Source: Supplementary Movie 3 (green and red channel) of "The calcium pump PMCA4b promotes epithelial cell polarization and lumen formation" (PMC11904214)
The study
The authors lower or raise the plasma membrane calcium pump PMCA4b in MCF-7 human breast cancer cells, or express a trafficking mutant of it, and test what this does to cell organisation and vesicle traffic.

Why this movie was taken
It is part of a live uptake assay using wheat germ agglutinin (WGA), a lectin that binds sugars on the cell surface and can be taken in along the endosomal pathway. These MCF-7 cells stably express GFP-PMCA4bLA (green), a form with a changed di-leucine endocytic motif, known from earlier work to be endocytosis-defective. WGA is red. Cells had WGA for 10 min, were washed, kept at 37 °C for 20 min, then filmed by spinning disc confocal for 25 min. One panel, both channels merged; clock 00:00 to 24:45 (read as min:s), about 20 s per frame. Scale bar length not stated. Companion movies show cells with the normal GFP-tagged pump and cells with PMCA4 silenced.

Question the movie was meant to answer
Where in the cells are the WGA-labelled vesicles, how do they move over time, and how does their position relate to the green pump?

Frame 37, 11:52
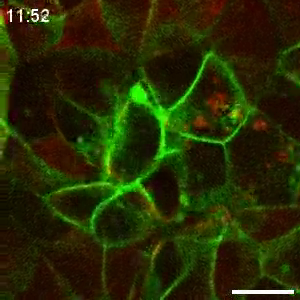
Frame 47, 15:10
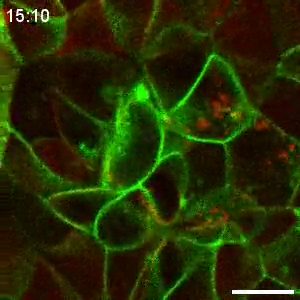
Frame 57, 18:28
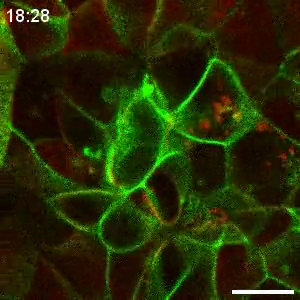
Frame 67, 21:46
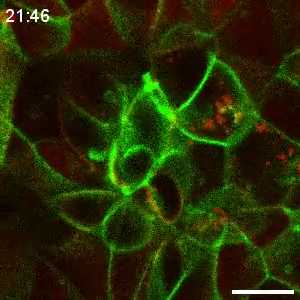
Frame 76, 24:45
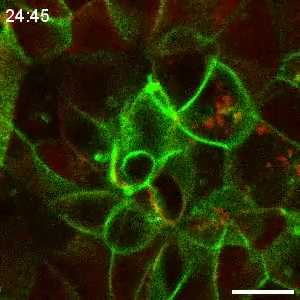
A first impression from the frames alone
A WGA-free, pump-lined round compartment appears and closes within a few minutes. Seen: a faint GFP arc appears on the side facing the cell body at about 18:48. It strengthens and closes into a smooth ring by 21:46-24:45, while the interior loses GFP haze. No WGA is detectable on the ring, although the cell's outer wall beside it stays WGA-labelled. Established: MCF-7 and other breast cancer cells can form intracytoplasmic lumina and can engulf neighbours (entosis). Inference: an endocytosis-impaired pump lining a large internal compartment would be notable. It could come from unlabelled apical or recycling membrane, from newly made pump, or from partition of the dark oval present since 00:00. In that last case an old space is being divided rather than a new one made. A neighbour's bulge or a dome-shaped surface pocket entering the plane could look the same.

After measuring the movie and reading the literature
A lectin-free, pump-lined ring sharpens in one cell
In one very bright breast cancer cell (1 event, 1 cell, 1 movie), a round dark space roughly 10 micrometres wide becomes sharply outlined by the calcium pump within about six minutes with almost no surface-lectin label, but a single optical plane cannot tell whether the space is inside the cell or is a pocket, a neighbour pushing in, or a change of focus.

No z-stack, nuclear dye or fluid marker is available, so the decisive test cannot be run. What follows is one event, in one cell, in one mutant-pump movie; none was seen closing in the single normal-pump movie.

The ring itself is real in the images. In the brightest GFP-PMCA4bLA cell a faint arc is visible by frames 57-59 and becomes a smooth outline by frame 76. On a narrow upper arc the GFP peak rises from about 92 to 177, while the centre falls from 34 at frame 58 to 18. In the red-only version of the film WGA stays at 19-21 through the arc. The measurement can detect WGA: the left wall of the same cell gives 70 units of excess at similar GFP.

Several results narrow the first reading. A dark region is already separable there at frame 55 and narrows afterwards, from 680 px at frame 59 to 463 px at frame 75 at one threshold, mostly by frame 67. So a boundary sharpens round a space; the making of a space is not seen. Whether it is the same space as the dark oval present from the start is not shown. The onset is blurred by compression, with fine detail lowest at frames 31-51. Low WGA is common on closed borders here; the ring's right side (0.063) matches the poorest of them (0.065), and only the top arc (0.016) is poorer.

I favour, at about even odds, a lateral or basal pocket or a low-GFP neighbour's bulge being outlined by the bright cell. The space keeps contact with the lower-right border and ends darker than the cell's upper oval. Slow focus change is the main rival. Frames 57 and 75 match after a 3-px shift and WGA outlines hardly move, yet this cell showed larger block changes earlier in the film, so the ring is not an outlier overall. An intracellular lumen is possible and unproven; a whole engulfed cell is unlikely. Cause, topology and any link to the mutation are untested.

In the passages and figures I opened, the authors do not report it; the film serves the WGA vesicle assay. Supplementary Fig. 5 insets show round pump-lined outlines in fixed mutant cells, unremarked. The nearest opened work is entosis in adherent MCF-7, with inverse blebs next. A z-stack with a fluid dye would settle it.

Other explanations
1. Slow focus change through a static dome, neighbour or pocket: about 28%. For: the field drifts 19 px over the film; this cell and neighbours change shape throughout; median block change in frames 57-75 (9.1) is no lower than in earlier windows (8.2-11.0), and earlier windows hold larger single-block changes in this same cell (47-58) than the ring (36.9), so the ring is not an outlier over the whole film. Against: after a 3-px shift frames 57 and 75 match well (GFP r=0.906, WGA r=0.853), WGA outlines hardly move, and within that window the ring block is the largest change. Not excluded.
2. True intracellular lumen, vacuole or apical compartment: about 15%. For: smooth ring, dark inside, WGA-poor top arc. Against: touches the border, narrows, no apical marker, no z data.
3. Complete cell-in-cell (entosis): about 5%. Kind of cell line fits; no inner nucleus or entry seen, small for a whole cell.
4. Nuclear outline of the bright cell: about 2%. Interior ends darker than the upper oval and rim is plasma-membrane bright, but there is no nuclear dye.
5. Pure codec artefact: near 0% for the ring, likely to affect its apparent onset.

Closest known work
Nearest opened: PMC5624876 (passages): entosis in adherent MCF-7 at 1.5-2%, rounded inner cell in a vacuole. Same cell line and a round internal profile; differs in that no inner cell or entry is seen here.
PMC9944300 (passages): giant vacuoles as inverse blebs, membrane invaginating over minutes. Similar geometry and time scale; endothelium under pressure, model paper.
PMC11542918 (passages): giant vacuole from membrane invagination in detached MCF-10A after actin disruption; adherent cells did not form it.
PMC10656516 (not opened, abstract only): fluid microlumens at adhered membranes of vesicles.
PMC11904214 (source, passages): LA cells form microlumens in 3D and few pre-lumens in 2D.
What is left as new: one filmed instance of a WGA-poor ring rich in the mutant pump sharpening over minutes, of unknown topology. Searches for the mutant pump and intracytoplasmic lumina in MCF-7 gave no direct match; that is limited to this index.

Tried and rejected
Merged-channel red as WGA readout: rejected; a thin red rim on the ring at frames 66-76 is absent from the red-only movie. Channel misregistration: best offset 1 px. First tracking run reached the outer wall (WGA values 31-34 contaminated); repeated on a narrow upper arc. Automatic hole search returned ordinary cell interiors as well as the ring, so it is not an event count. Integrated pump amount on the ring was not measured, so redistribution versus delivery is untested.

